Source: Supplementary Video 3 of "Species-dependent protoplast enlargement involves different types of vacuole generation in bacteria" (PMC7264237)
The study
The authors grow giant bacterial cells by blocking cell wall synthesis with penicillin, so that substances can be microinjected into them. They compare vacuoles and membrane properties in Lelliottia amnigena (gram-negative) and Enterococcus faecalis (gram-positive).

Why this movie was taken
It is one of the microinjection tests of membrane properties. The cells are L. amnigena spheroplasts enlarged for 20 h in MMB3CaKMg medium (calcium, potassium and magnesium salts) with penicillin G. A holding pipette (left) fixes one cell; a microinjection needle (right, 0.5 µm pore) is used to remove its outer membrane and release a solution of blue fluorescent protein (BFP). It is unsure whether the outer membrane removal is included in this clip. Imaging is differential interference contrast, single view, so BFP fluorescence is not shown. Scale bar 50 µm. No clock is printed; frame interval is not given, and many frames are duplicates.

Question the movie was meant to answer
How do the cell and its membrane respond when solution is released from the needle?

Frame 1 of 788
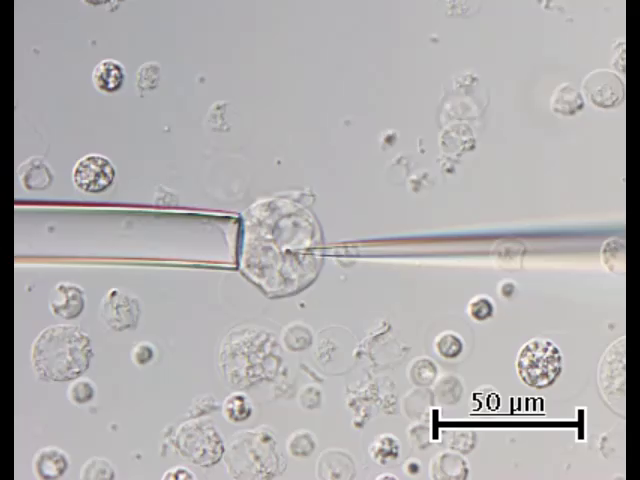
The held cell is a Lelliottia amnigena spheroplast, a gram-negative rod turned into a sphere roughly 30–35 µm across. Penicillin G blocks the transpeptidases that cross-link peptidoglycan, so the cell cannot build its wall to divide or keep its rod shape, yet it goes on making membrane and cytoplasm. Calcium and magnesium are known to bind the lipopolysaccharide of the gram-negative outer membrane and help maintain the cell surface (PMC7582836). Inside that membrane lie the periplasm and the inner membrane, which bounds the cytoplasm and its vacuoles. With little or no wall to bear load, the membranes themselves must take up any added volume by unfolding, stretching slightly or tearing, and the injection of BFP solution will test this.

At present the cell is intact in outline and crowded with vacuoles, including one about 13 µm wide whose border meets the needle tip. Suction flattens the cell against the holding pipette, and its lower edge is drawn into a corner, which shows how easily the envelope deforms. A single view cannot show whether the tip has pierced the inner membrane or the vacuole, or whether the outer membrane is still on. The neighbours range from compact to vacuolated to ghost-like, so the cells have fared unevenly.

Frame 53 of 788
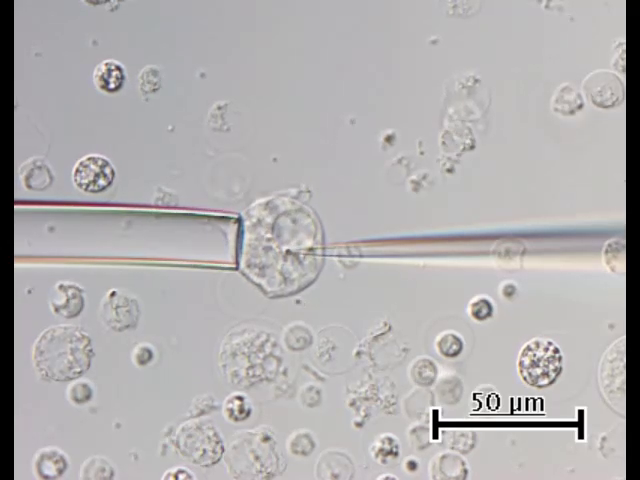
The large vacuole beside the needle tip is already swelling. Its diameter rises from about 13 to nearly 15 µm, and its roof moves about 1 µm away from the needle while the tip, the pipette mouth and the lower corner of the cell stay put, so drift of the whole cell does not explain it. The envelope on the needle side advances only about 0.3 µm, so most of the change is local to this compartment. If the vacuole is roughly spherical, that modest gain in width means about 40% more volume.

Slow delivery from the tip, which sits at the vacuole's border, is the most direct explanation. Osmotic water entry after a puncture would look similar, and a small focus change, which also smooths the vacuole's interior, may exaggerate the gain. The free vacuolated neighbours keep their diameters, which argues against a general osmotic change in the medium. No cytoplasm spills out around the glass, so if the tip has pierced the envelope the membrane has probably sealed around it.

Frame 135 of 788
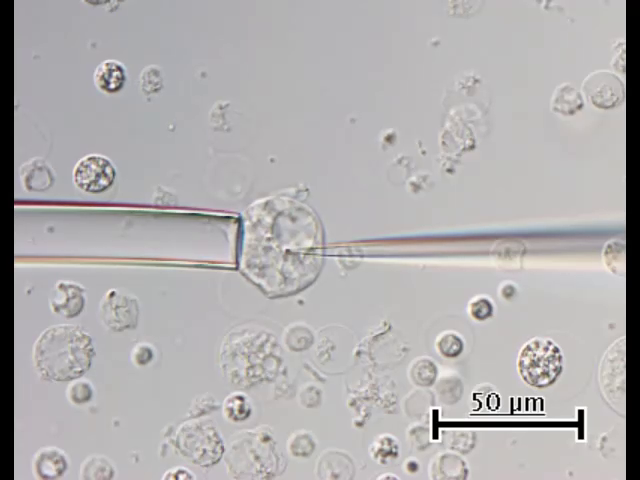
The large vacuole goes on enlarging, to about 15 µm, as its roof rises by nearly 1 µm more. It does so although more than half of this stretch is repeated frames, so the fluid is gained in fewer real moments than the frame numbers suggest. The small projection on top of the cell leans slightly toward the holding pipette over the same period.

The corner in the lower edge of the cell is a useful gauge. A closed membrane bag that gains fluid can round up before it has to stretch, so filling of the whole cell should probably soften that corner, unless suction keeps pulling it out. It stays just as sharp, so the gain is still local to the vacuole and has not rounded the envelope. There is also no sign of a strong jet escaping into the medium, since the small cell beside the needle shaft shifts only slightly. A slow trickle into the vacuole fits best, but water drawn in by osmosis remains possible without BFP fluorescence. The cell sheds no visible cytoplasm around the needle, so its envelope still tolerates the contact.

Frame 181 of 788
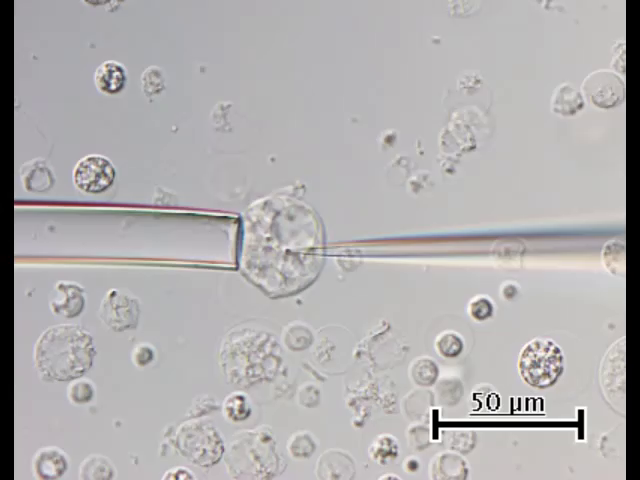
The vacuole continues its slow expansion, its roof rising by roughly 0.7 µm. The layer of granular cytoplasm between the roof and the cell's upper envelope thins, and the envelope on the needle side advances by about 0.3 µm. The vacuole is therefore taking up room partly by displacing cytoplasm and partly by pushing the envelope out. Below the tip the smaller vacuoles keep their general arrangement, with none clearly seen merging or bursting, so the added fluid is not obviously entering the cytoplasm there.

At the holding pipette, the cell stays flattened across the mouth, with no clear tongue of membrane creeping inside. Suction and the envelope's resistance therefore appear balanced, and the cell is not visibly losing volume into the pipette. This fits a closed envelope under modest load, but does not show which membrane carries it or whether the tip lies inside the vacuole or only against it.

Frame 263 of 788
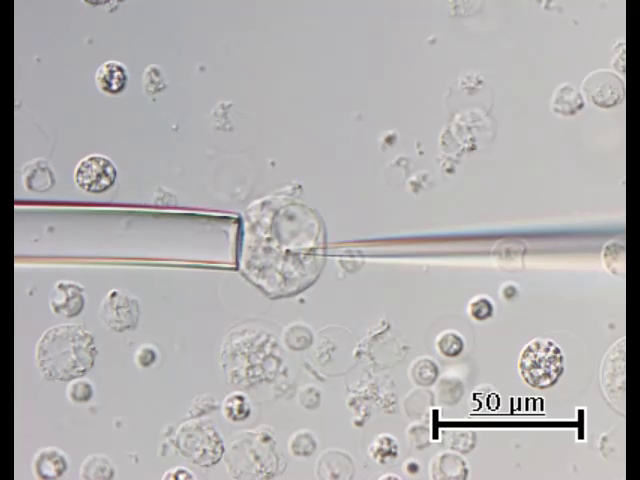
The large vacuole keeps filling and now spans about 16 µm. Its roof rises by a further 0.8–0.9 µm and the needle-side envelope moves out by about 0.4 µm, while the lower corner and the flattened contact with the holding pipette hold. A focus shift makes the rim sharper over the same period, but the needle, pipette and free neighbours do not change size or place enough to account for the movement. The rim is smooth, rounded and continuous beside the needle tip, as expected of a closed membrane holding fluid, whether the tip lies inside it, against it, or above or below it.

The shift also helps reveal how the envelope can be arranged in other cells. A vacuolated neighbour below the held cell has a thin outer boundary standing away from its granular body. This may be outer membrane separated from the inner membrane across a widened periplasm, as known in enlarged gram-negative spheroplasts. Pale empty-looking spheres may be ghosts that kept or resealed their membranes after losing their contents.

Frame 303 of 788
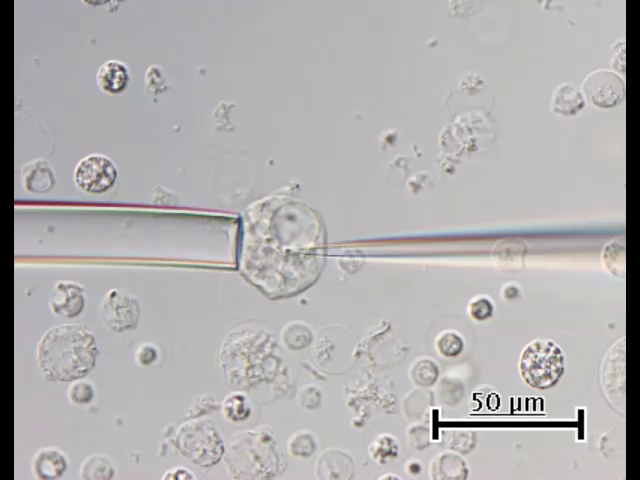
The vacuole gains a little more, its roof rising by only about 0.3 µm, so filling continues more slowly or at the edge of what can be measured here. The cell's lower corner and its flattened contact with the holding pipette keep their shape, and no cytoplasm escapes.

A dark spot already present within the outline of the vacuole becomes darker about a third of the way through the interval and then persists. It could be a granule or small vesicle in the vacuole's fluid, or cytoplasmic material lying above or below it. The texture of the surrounding cytoplasm changes at the same moment, so a slight focus change is probably enough to explain the darkening. If a jet were driven into the vacuole its contents should be stirred, but the spot shows no sustained movement away from the tip. Any delivery must therefore be gentle, and the vacuole membrane appears intact throughout.

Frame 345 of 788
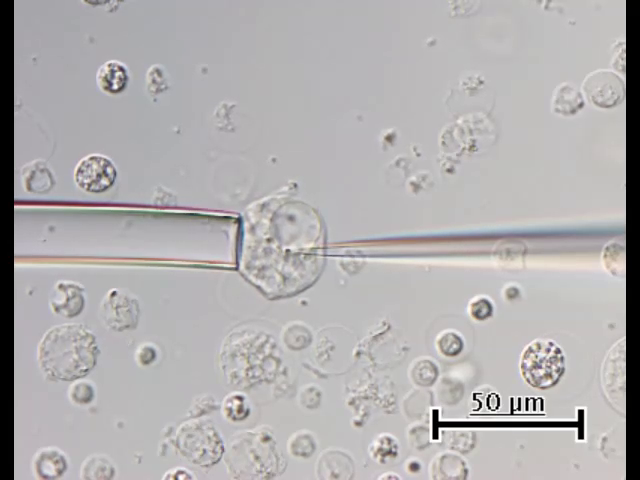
The large vacuole edges up to about 17 µm, with its roof rising another 0.3 µm or so, and nothing leaks visibly from the cell. The dark spot within its outline stays in almost the same place, so there is no sign of a strong flow stirring the vacuole's fluid. If the spot is inside the vacuole, it may be attached to the membrane; otherwise it is probably cytoplasm above or below.

The envelope looks a little crisper, with nearly straight edges running from the pipette mouth to the lower corner and to the small projection on top. Straight stretches like these suggest membrane pulled between points of attachment rather than rounded by internal pressure, so the fluid gained so far is held by the vacuole without inflating the whole cell. The thin upper sheet could be outer membrane lifted off the cell body, but it could equally be the whole envelope. Faint ghosts near the pipette also become clearer, so a focus change probably explains the sharper edges, rather than a new rise in tension.

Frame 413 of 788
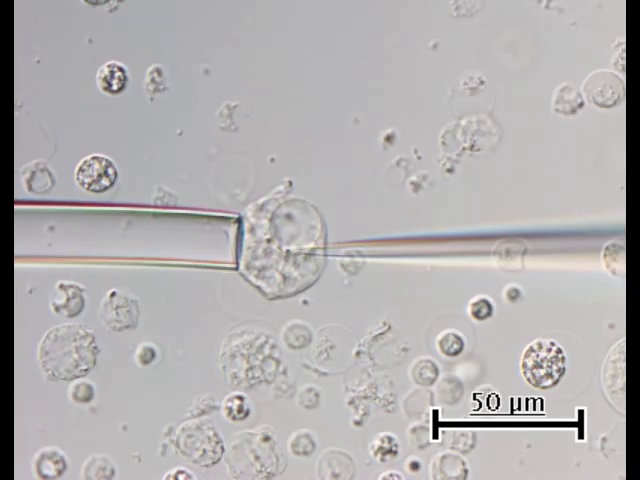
The large vacuole continues to fill, at a slightly quicker pace, reaching nearly 18 µm. Its roof moves outward by about 0.6 µm and its needle-side rim by about 0.5 µm, while its pipette-facing side and the envelope beyond its needle side move only 0.1–0.2 µm. The small projection on top of the cell is carried about 1.5 µm toward the pipette in gradual steps, whereas several free cells drift slightly the other way, so drift of the medium does not explain it.

A gain of about 4% in diameter means roughly 12% more volume, taken up by unfolding or slight stretching of the vacuole's membrane. A slow trickle from the needle could do this, but so could osmotic water entry, and a slight tilt of the cell could add to the projection's movement. The lower corner stays sharp and no cytoplasm escapes, so the added fluid has not rounded the whole cell or torn its envelope.

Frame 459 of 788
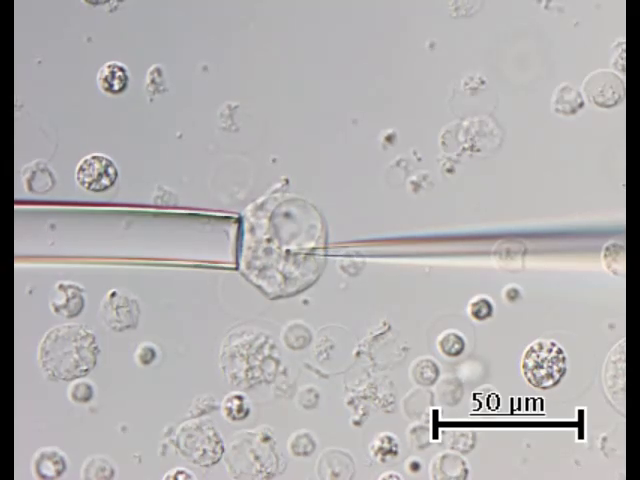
The large vacuole grows only slightly here and stays near 18 µm. Its roof rises by about 0.1–0.3 µm and the envelope beside it bulges outward by about 0.2 µm, close to the limit of what can be measured. The projection on top of the cell leans about 1 µm further toward the holding pipette in small steps, while nearby free particles do not follow it; a swelling base could push it over, though slow tilt of the cell could contribute.

The vacuole's membrane has probably drawn on folds, stored tubes or added lipid to come this far. Pure lipid bilayers rupture at about 2–4% area strain, whereas isolated mammalian plasma membrane can release far more area from tubular reserves (PMC8564416), and the expansion already seen exceeds plain stretch several times over. The lower half of the cell, including its sharp corner, barely changes, so the gain remains local. The needle may be feeding the vacuole, but osmotic water entry remains possible. The dark spots within the vacuole show no sign of a strong jet, and its rim remains closed.

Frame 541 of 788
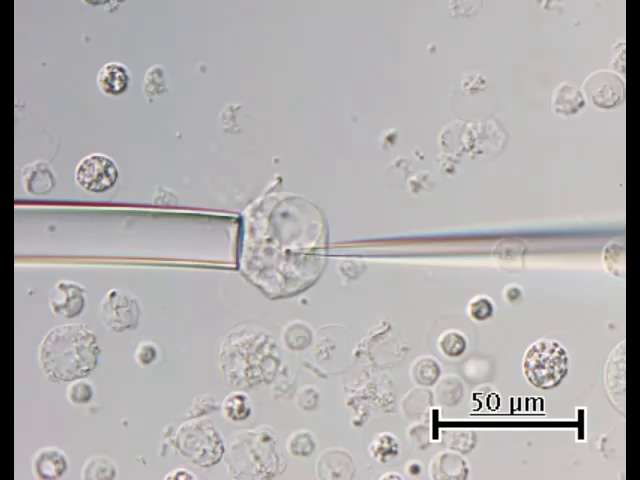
The large vacuole is still filling slowly, to a little over 18 µm, and the upper part of the cell is being reshaped around it. The vacuole's roof rises by about 0.6 µm, pushing out the thin envelope above it. The projection tips toward the holding pipette by roughly 2 µm and stands more upright, probably because the bulging surface beside its base swings it over. The needle tip, the lower corner and the pipette mouth barely move, so local expansion explains this better than rotation of the whole cell.

Pressure in a fluid-filled bag should spread quickly, so the persistent corner suggests that suction, stiffer contents or residual wall holds the envelope there, while the slacker upper part gives way. No cytoplasm escapes and the dark spots within the vacuole are not swept about, which fits a slow trickle from the needle. Osmotic water entry would look much the same without BFP fluorescence.

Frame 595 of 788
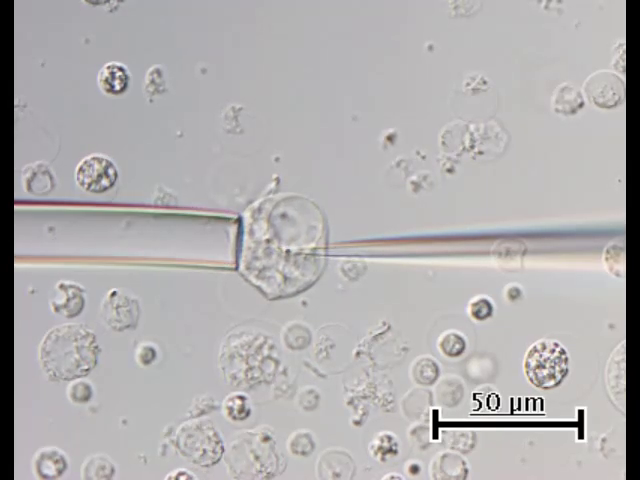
The large vacuole is still enlarging, by about 0.3 µm, which is much the same pace per frame as in the previous interval. It is easily mistaken for a standstill because the step is so small, but the roof and the upper rim move out together. A constant inflow would be expected to widen a large vacuole more slowly than a small one, so the modest step need not mean that inflow is failing or that the membrane has run out of slack.

The projection on top of the cell leans about 0.7 µm further toward the holding pipette. The pipette mouth does not move that way, so the lean belongs to the cell or the strand itself rather than to its holder.

Midway through, the vacuole and the cytoplasm around it change in sharpness, and a free vacuolated neighbour changes at the same moment, so focus or image quality explains this rather than an event in the cell. The rim stays closed and no cytoplasm escapes, so the membranes are tolerating the volume gained, whether it came from the needle or by osmosis.

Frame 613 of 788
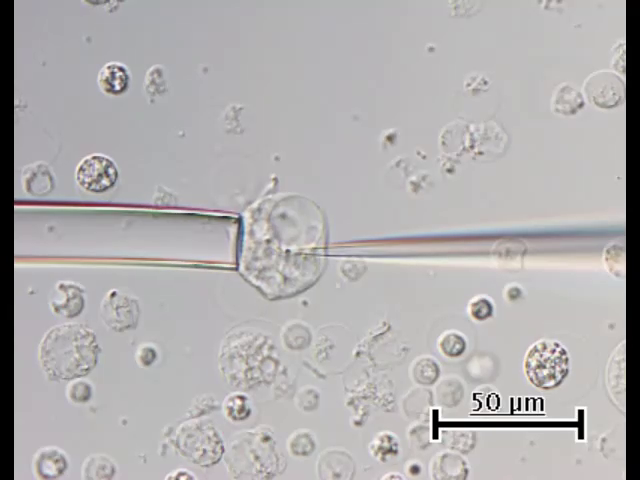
The large vacuole shows no measurable change, but this interval is too short to mean that filling has paused. At the pace just before, the roof would move by only about 0.1 µm, which is below what can be resolved. Its rim, the thin envelope over it and the dark spots within its outline keep their places.

The vacuole also does not shrink, so its membrane appears to retain the added fluid, with no sign of a leak around the needle. The projection on top leans slightly further toward the holding pipette while the mouth and the lower corner stay put. That shift is well under 1 µm and could be passive bending of a flexible strand, so it says little about filling.

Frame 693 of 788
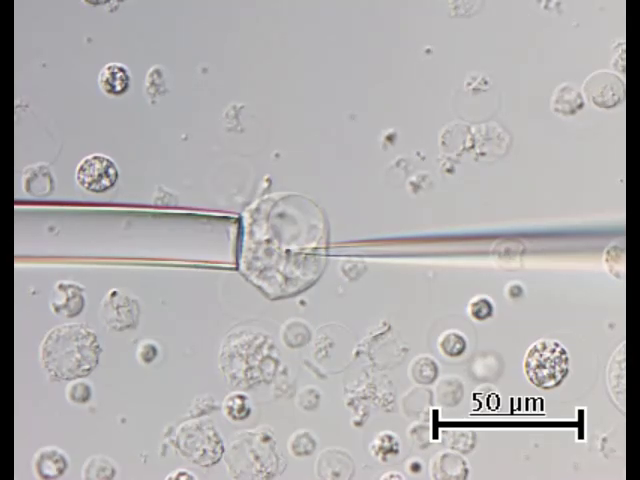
The vacuole goes on filling slowly and now spans about 19 µm. Its roof rises by roughly 0.3–0.6 µm and the envelope beside it on the needle side advances by about 0.5 µm. Ghost envelopes elsewhere become clearer, so part of this may be a focus change, but the direction matches the growth before it.

The clearest movement is in the projection, which leans gradually about 2 µm further toward the holding pipette while the mouth and lower corner stay put. A few small free particles drift the same way by less than 1 µm, so gentle flow could bend this flexible strand as well as swelling at its base.

The vacuole neither collapses nor shows strong stirring of its dark spots, and no cytoplasm escapes around the needle. Its membrane therefore still holds the added volume; the inflow is slow and, without BFP fluorescence, cannot be separated from osmotic water entry.

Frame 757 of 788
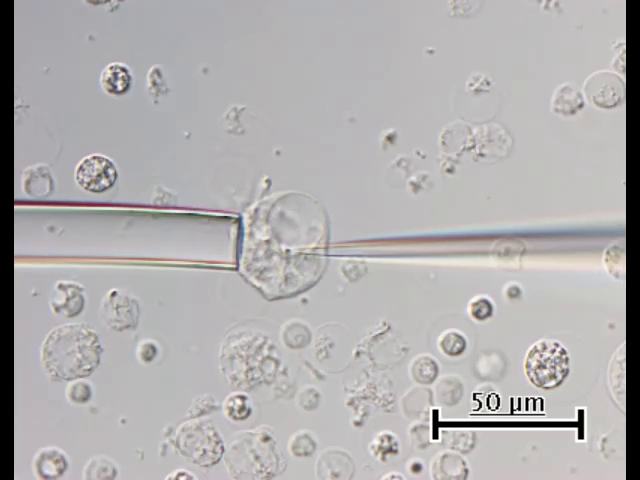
The large vacuole keeps its gained volume and is probably still filling very slowly. Its roof and the envelope over it sit slightly higher, by less than 1 µm, while the lower corner and the flattened contact with the holding pipette barely change. The projection hardly leans further, so this small rise does not depend on that doubtful gauge.

In the last few frames the cytoplasm beneath the vacuole changes in appearance: a small round vacuole near the pipette becomes less distinct, and both the dark point at the needle tip and the dark spot within the large vacuole lose contrast. A free vacuolated neighbour changes, less strongly, at the same moment. A shift of focus or image quality is therefore the likeliest cause, though a small release displacing nearby cytoplasm is not excluded. The spot's fading would fit material lying above or below the vacuole rather than in the focal plane. There is no collapse or visible escape of cytoplasm, so the membranes still tolerate the needle and the expansion, but the fluid's source remains unresolved.

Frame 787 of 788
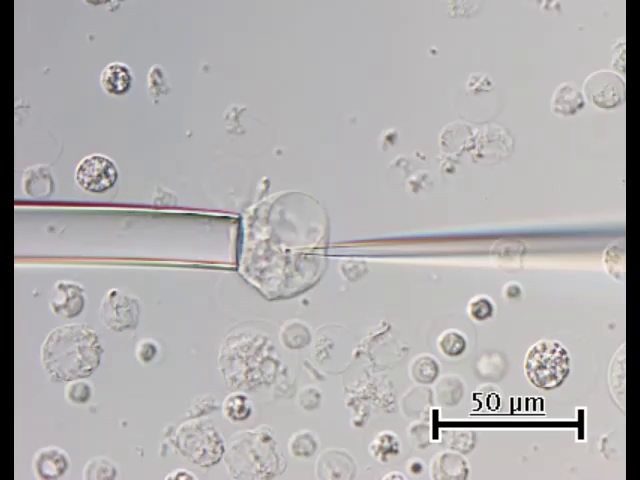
The large vacuole holds its gained volume to the end of the clip. It spans about 20 µm, and its roof sits about 0.5 µm farther out, though the view inside the cell is still changing, so this last step may be partly focus. The dark spot within the vacuole fades further, and the cytoplasm under the tip keeps a different look, without collapse or a leak. The dark point at the needle tip is clear again, so its brief fading was probably an imaging effect rather than a release. The projection leans slightly further toward the holding pipette while some free particles drift the other way, so flow is a poorer explanation for this small lean, though the strand remains a weak gauge.

Over the movie, the cell has accommodated slow, local expansion of one vacuole without visible rupture, collapse or escape of cytoplasm. Its persistent lower corner suggests that the added volume never rounded the whole envelope. Delivery into the vacuole through the needle fits this, but osmotic water entry does too; BFP fluorescence would be needed to tell which compartment received the solution. No outer membrane removal is visible here.

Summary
Penicillin leaves *L. amnigena* without the cross-linked wall needed to keep its rod shape, so membranes must accommodate most added volume. The held spheroplast responds by slowly enlarging one large vacuole whose border meets the needle tip. Growth is under way from the first frames and runs through nearly the whole clip: the vacuole spans about 13 µm at frame 1, 16 µm at 263, 18 µm at 413, 19 µm at 613 and 20 µm at 787. The roof rises about 7 µm in all, fastest early on, while the needle tip and pipette mouth stay fixed. Small focus changes may add to single steps, notably near the end, but not to the whole trend.

As the vacuole grows, the cytoplasm over it thins, its roof bulges and the needle-side envelope advances about 2.5 µm, while granular cytoplasm remains toward the pipette and the lower corner. The lower envelope moves less than 1 µm and its corner stays sharp. No rupture, collapse or visible escape of cytoplasm occurs. Frame numbers are the only clock, and repeated frames, mostly between 53 and 119, prevent reliable rates.

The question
The movie answers partly. The cell responds with gradual, local expansion of one vacuole while its membranes tolerate the needle, shown best by frames 1, 263, 413, 613 and 787. Two free neighbours keep their diameters to within about 0.2 µm, and a vacuole in a third stays near 5.5 µm, which makes a general osmotic change in the medium unlikely and favours a cause local to the held cell. The authors' legend describes the video as generation of a vacuole-like structure including fluorescent protein with the micromanipulator, which supports delivery from the needle into this vacuole. The frames alone do not exclude a puncture that alters ion balance and draws in water. The vacuole is already present at frame 1, so the clip shows its enlargement, not its origin. The moment of release is not visible, nor is BFP. Outer membrane removal is not seen, so the movie does not show which membrane tolerates the injection.

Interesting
1. The vacuole's diameter gain implies, if it is spherical, more than twice the membrane area and about three and a half times the volume, some 3 pL. Pure lipid membranes rupture at about 2–4% area strain (PMC8564416), so stretch alone cannot supply this; folds, stored tubes or fusion with smaller vacuoles might. Diameter gain slows as the vacuole grows, roughly as a steady inflow would predict. I am fairly sure of growth, unsure of the source. Membrane dye with confocal stacks during injection of a fluorescent tracer would test it.

2. The projection's tip travels about 15 µm toward the pipette and changes from a low flap to an upright stalk. The swelling vacuole may push a slack outer sheet aside, or the cell may roll slightly. The movement is clear, its cause uncertain. Tracking beads bound to the outer membrane, with and without injection, would separate them.

3. Two free bodies above the needle rearrange from stacked to side by side while staying in contact, and a thin envelope remains above them. They might adhere or share an outer membrane, but drift could produce this. My confidence is low. Outer membrane labelling and gentle pulling with a pipette would test the connection.

